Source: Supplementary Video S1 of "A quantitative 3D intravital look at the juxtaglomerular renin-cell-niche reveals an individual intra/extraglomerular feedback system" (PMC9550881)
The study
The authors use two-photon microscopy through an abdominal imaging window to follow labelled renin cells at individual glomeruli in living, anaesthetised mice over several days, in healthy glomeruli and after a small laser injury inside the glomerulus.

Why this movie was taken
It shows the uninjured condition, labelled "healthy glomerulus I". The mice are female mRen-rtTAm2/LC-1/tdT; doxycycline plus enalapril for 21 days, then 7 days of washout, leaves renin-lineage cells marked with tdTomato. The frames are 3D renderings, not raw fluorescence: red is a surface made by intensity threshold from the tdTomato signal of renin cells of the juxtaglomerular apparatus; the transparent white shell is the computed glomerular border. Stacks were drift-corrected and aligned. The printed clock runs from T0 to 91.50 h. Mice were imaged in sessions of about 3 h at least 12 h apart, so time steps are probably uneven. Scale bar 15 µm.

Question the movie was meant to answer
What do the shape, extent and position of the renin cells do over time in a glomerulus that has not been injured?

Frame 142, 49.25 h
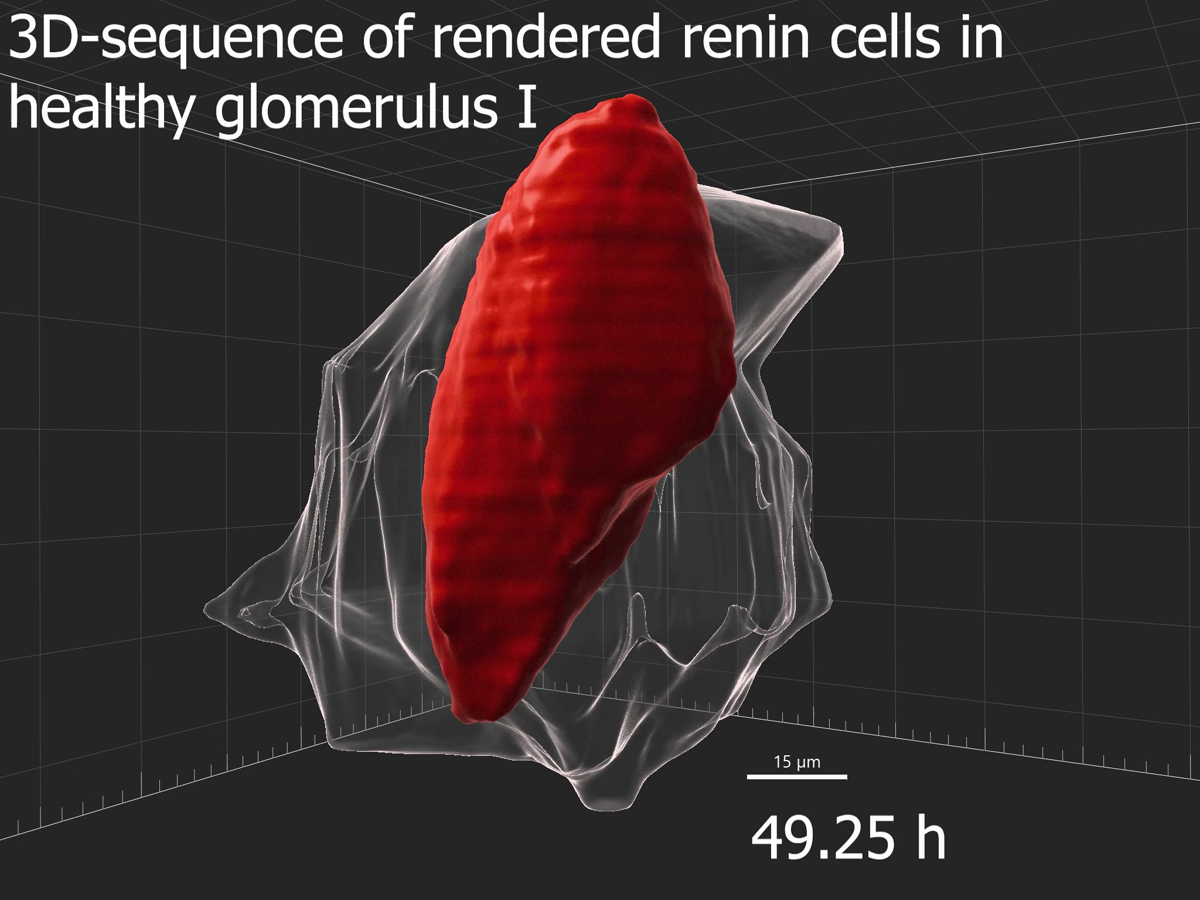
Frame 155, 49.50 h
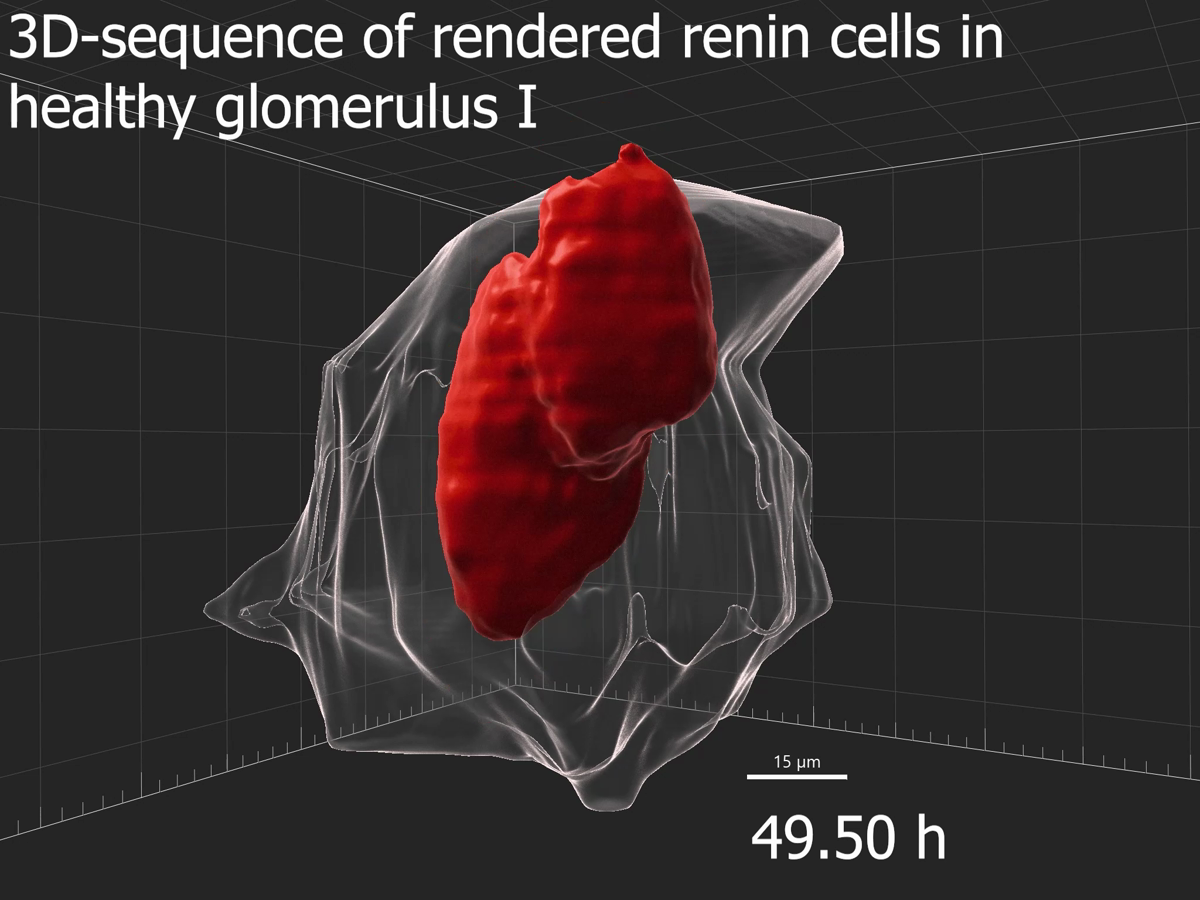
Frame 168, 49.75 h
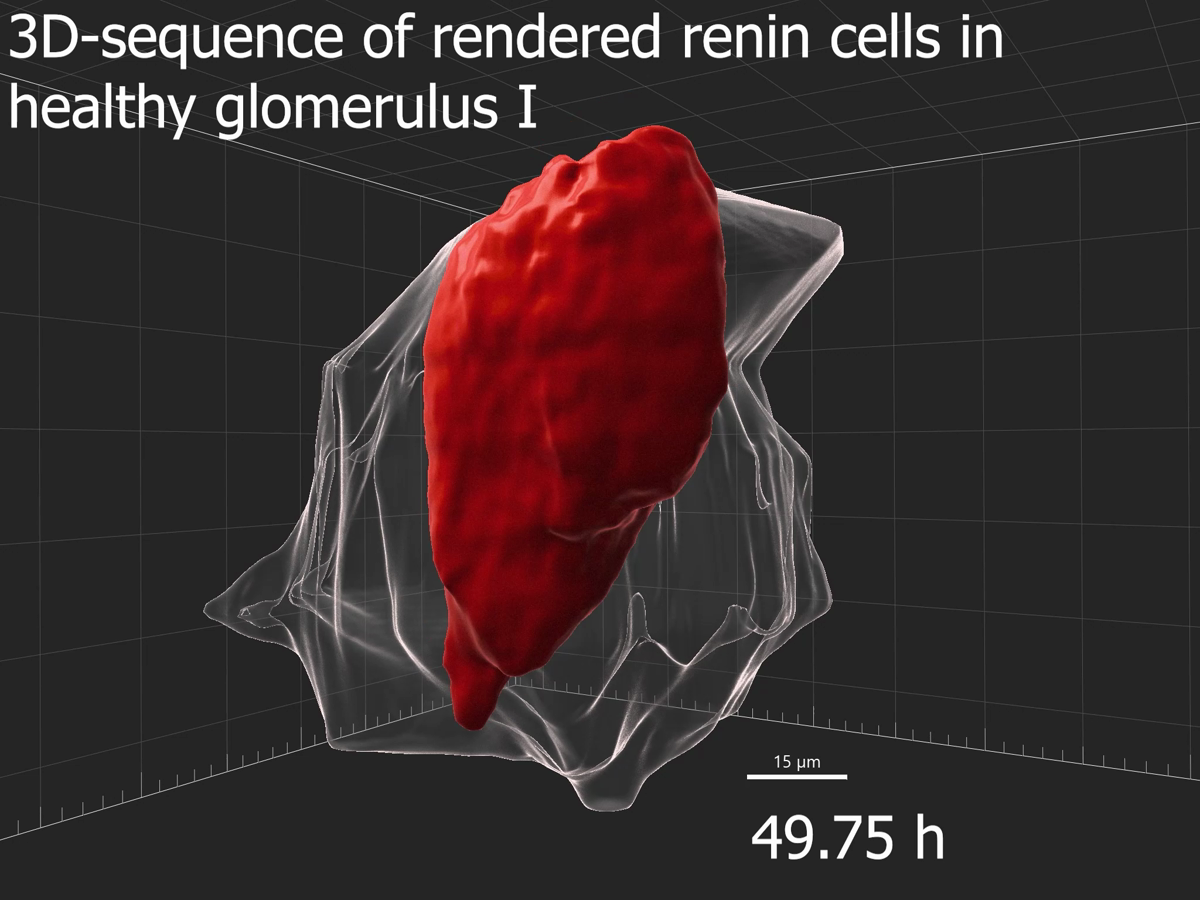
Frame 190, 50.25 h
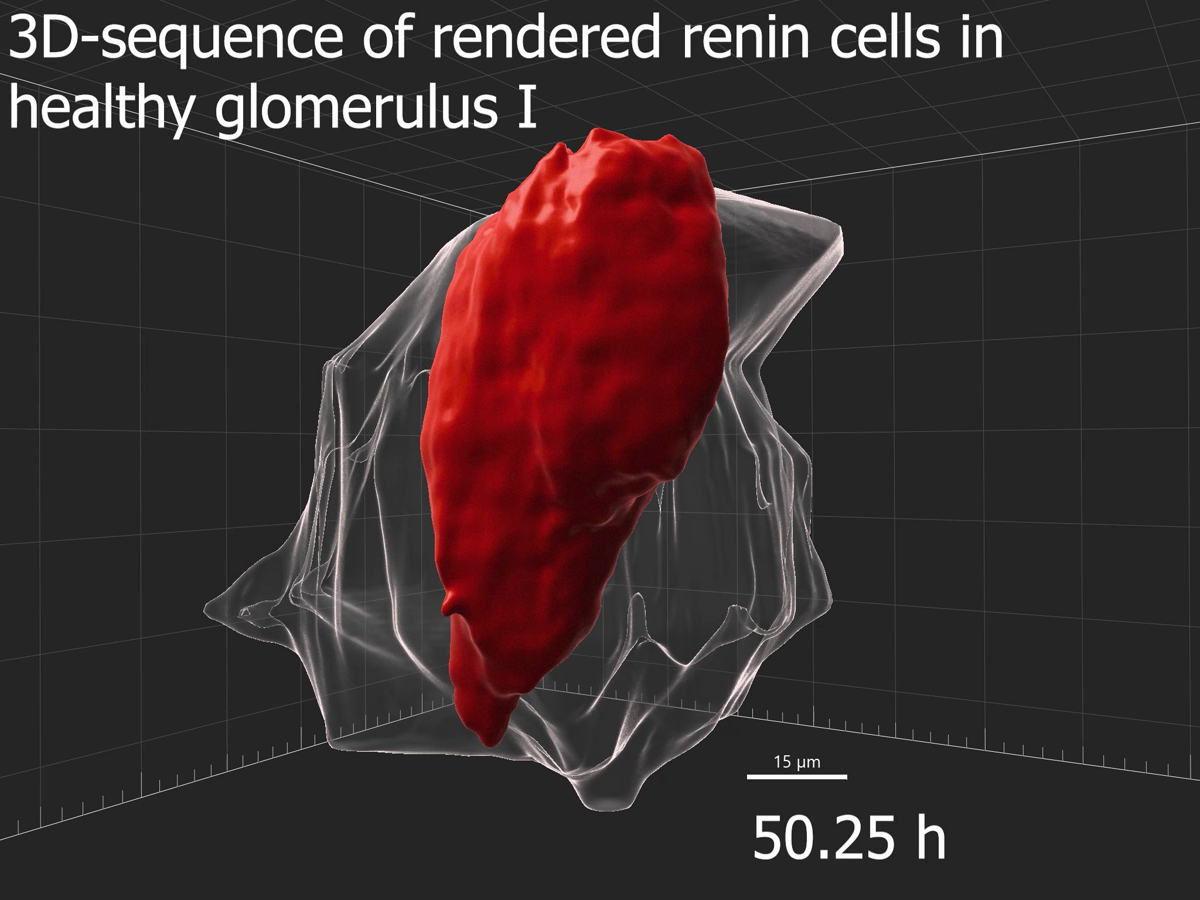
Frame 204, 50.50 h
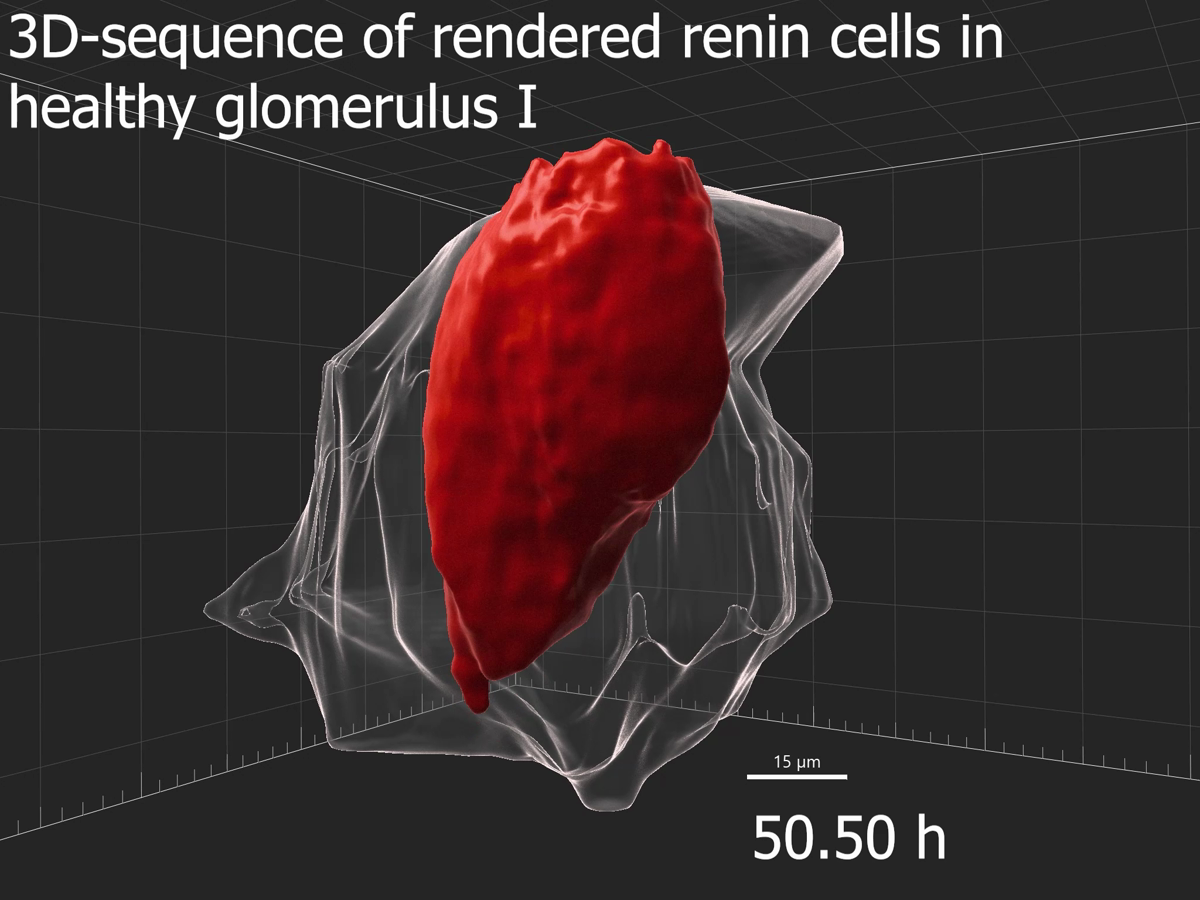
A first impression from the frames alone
Abrupt, reversible shrinkage exposes two lobes like those at T0. Seen: projected area falls about 28% in one surface switch. The inner end loses about 12 µm and the outer end 7-8 µm, while the flank away from the tuft centre hardly moves. Two lobes appear, closely resembling T0, and the next surface is large again. The loss is uneven, so it is not a simple uniform erosion of the outline. Established: loss of renin production would not erase the lineage tdTomato. Inference: the group may contain two constant bright clusters joined by a dimmer rim that is detected variably, for example because depth, focus or motion changed. Strong arteriolar contraction is less likely but possible. If the bright core is real, label content or cell geometry differs between core and rim, and part of the apparent growth since T0 is detection. The printed times lag the surfaces, so recovery could have taken minutes or crossed a session gap.

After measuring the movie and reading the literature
Renin cell shrinkage: probably one dim scan
In one scan out of 26 of an uninjured kidney filter, the drawn outline of the marked hormone-making cells looks a quarter smaller and split into two lobes, and a single dimmer scan drawn with a fixed brightness cut-off could produce this, though without the original images a real brief contraction cannot be ruled out.

The deciding test, re-thresholding the raw tdTomato stacks, cannot be run on this rendered movie. The cause is therefore inferred; only the outline is seen.

Renin cells sit in the wall of the arteriole entering the glomerulus. In 25 of 26 rendered scans of this one uninjured glomerulus the group keeps a similar outline. In one, at frame 155, projected area falls from 2851 to 2048 µm² (-28%); at frame 168 it is 2833. The other 23 steps have a median of 3% and never exceed 12%. The first reader's observation is real in the pixels.

Going in, the top retreats 7 µm and the bottom 12 µm, both flanks only about 2-3 µm apart from the opening cleft. The small outline lies wholly within both neighbours, and no shift explains it. Figure 3 calls this a side view, distinct from the top view along Z, so the vertical is probably the optical axis, where two-photon images are most blurred and fade with depth.

Could dimming suffice? Uniformly bright model cells outlined at a fixed threshold reproduced the area, end and side losses in 40 of 144 parameter sets. A special bright core is thus unnecessary. But 104 sets failed, 39 of the 40 successes needed axial blur of 5-7 µm, and brightness had to fall to 0.14-0.52. The paper does use intensity-threshold surfaces, though on normalised time points.

Some measurements go against this reading. Shrinking the earlier outline to 0.79 in length and 0.91 in width matches the small one fairly well (IoU 0.911), and recovery is equal in proportion, +21% in both directions. I therefore hold a dim or wrongly thresholded scan at about 70%, true core-rim label differences at 15% and a real contraction at 8%.

Timing is unsafe. In label order, the neighbours are 15 minutes away. Yet texture switches from striped to smooth as the outline recovers, the printed 30 h and 40 h gaps show no jump, and Figure 3's 68-70 h panels resemble by eye surfaces labelled about 18 h. Outline clustering did not confirm the break. Recovery in minutes is not shown.

The one other movie has no nested reversible collapse (0 of 1). All seven figures and the supplement were opened: the authors cite this video for reversible motion within minutes, but none of them shows the small surface. The nearest outside paper opened describes movement-related intensity drops and warped renderings in kidney imaging. What remains is a caution about this one scan, not new biology.

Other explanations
1. Real heterogeneity of label, two bright clusters and a dim rim detected variably (about 15%). For: same lobes at frame 1 and 155. Against: uniform label suffices in 40 of 144 model sets; lobes may be geometry only. Not testable here.
2. Real contraction or reshaping of the renin-cell group or arteriole (about 8%). For: renin cells and contractile muscle share the arteriolar wall; the paper claims reversible motion in minutes; a 0.79 x 0.91 contraction fits at IoU 0.911. Against: 1 of 26 scans, both switches 2-3 times larger than any other; complete nesting; in this single view the width also shrinks, so no compensating thickening is seen (hidden depth unmeasured).
3. Mis-registration or damaged slices (about 5%). Whole-object shift does not fix it; local slice faults untested.
4. Loss and return of tdTomato within a scan interval (<1%): lineage label is permanent (established).
Clock, a separate uncertainty: printed labels place the scans 15 min apart. Texture breaks at 155/168 and the counts are 1 + 13 + 12 surfaces, near T0 plus two 3 h runs at 15 min. Printed 30 h and 40 h gaps show no jump (IoU 0.962, 0.944). Fig 3's 68, 69, 70 h panels match by eye the consecutive surfaces 53, 65, 78, labelled 18.00-18.50 h. Against a break at 155/168: outline-only clustering chose 53, not 168, and frames 288, 1 and 300 break the simple texture split. So whether recovery took minutes or crossed a gap is unknown.

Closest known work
Nearest: PMC9550881 (source, opened): same movie; reports reversible surface motion in minutes as biology. Differs: does not report, plot or test this shrinkage.
PMC10164931 (opened, passages): serial two-photon kidney imaging on upright microscopes; movement gives warped 3D renderings and artificial intensity drops. Same kind of artefact; not renin-cell surfaces or thresholds.
PMC5362207 (opened, passages): renin-lineage cells imaged every 3 days after podocyte injury; migration, no 15-min series or shrinkage in the passages read.
PMC2949082 (opened, passages): review; renin and contractile cells share the arteriolar wall; no in vivo shrinkage in the passages read.
PMC11466195, PMC12695021 (search abstracts only): arteriole diameter, renin-cell calcium.
Left as new: only the measurement that this one surface is a probable detection failure; no new biology.

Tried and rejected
Rigid shift: no gain. Isotropic scaling: IoU 0.876 and 0.871. Uniform 2D erosion: IoU 0.85-0.86 with edge depths 1.4 to 7-8 µm. Anisotropic contraction NOT rejected: 0.911 from 142, 0.873 from 168. Model with isotropic or short axial blur: fails (0 of 36 at 1.5 µm). Stripe correlation with neighbours -0.02 and 0.25, uninformative. Stripe period unstable (26-45 px). Outline clustering did not support a break at 168. Nesting control: ordinary neighbours' shared cores are also contained at 94.5-100%, so nesting alone is weak evidence.

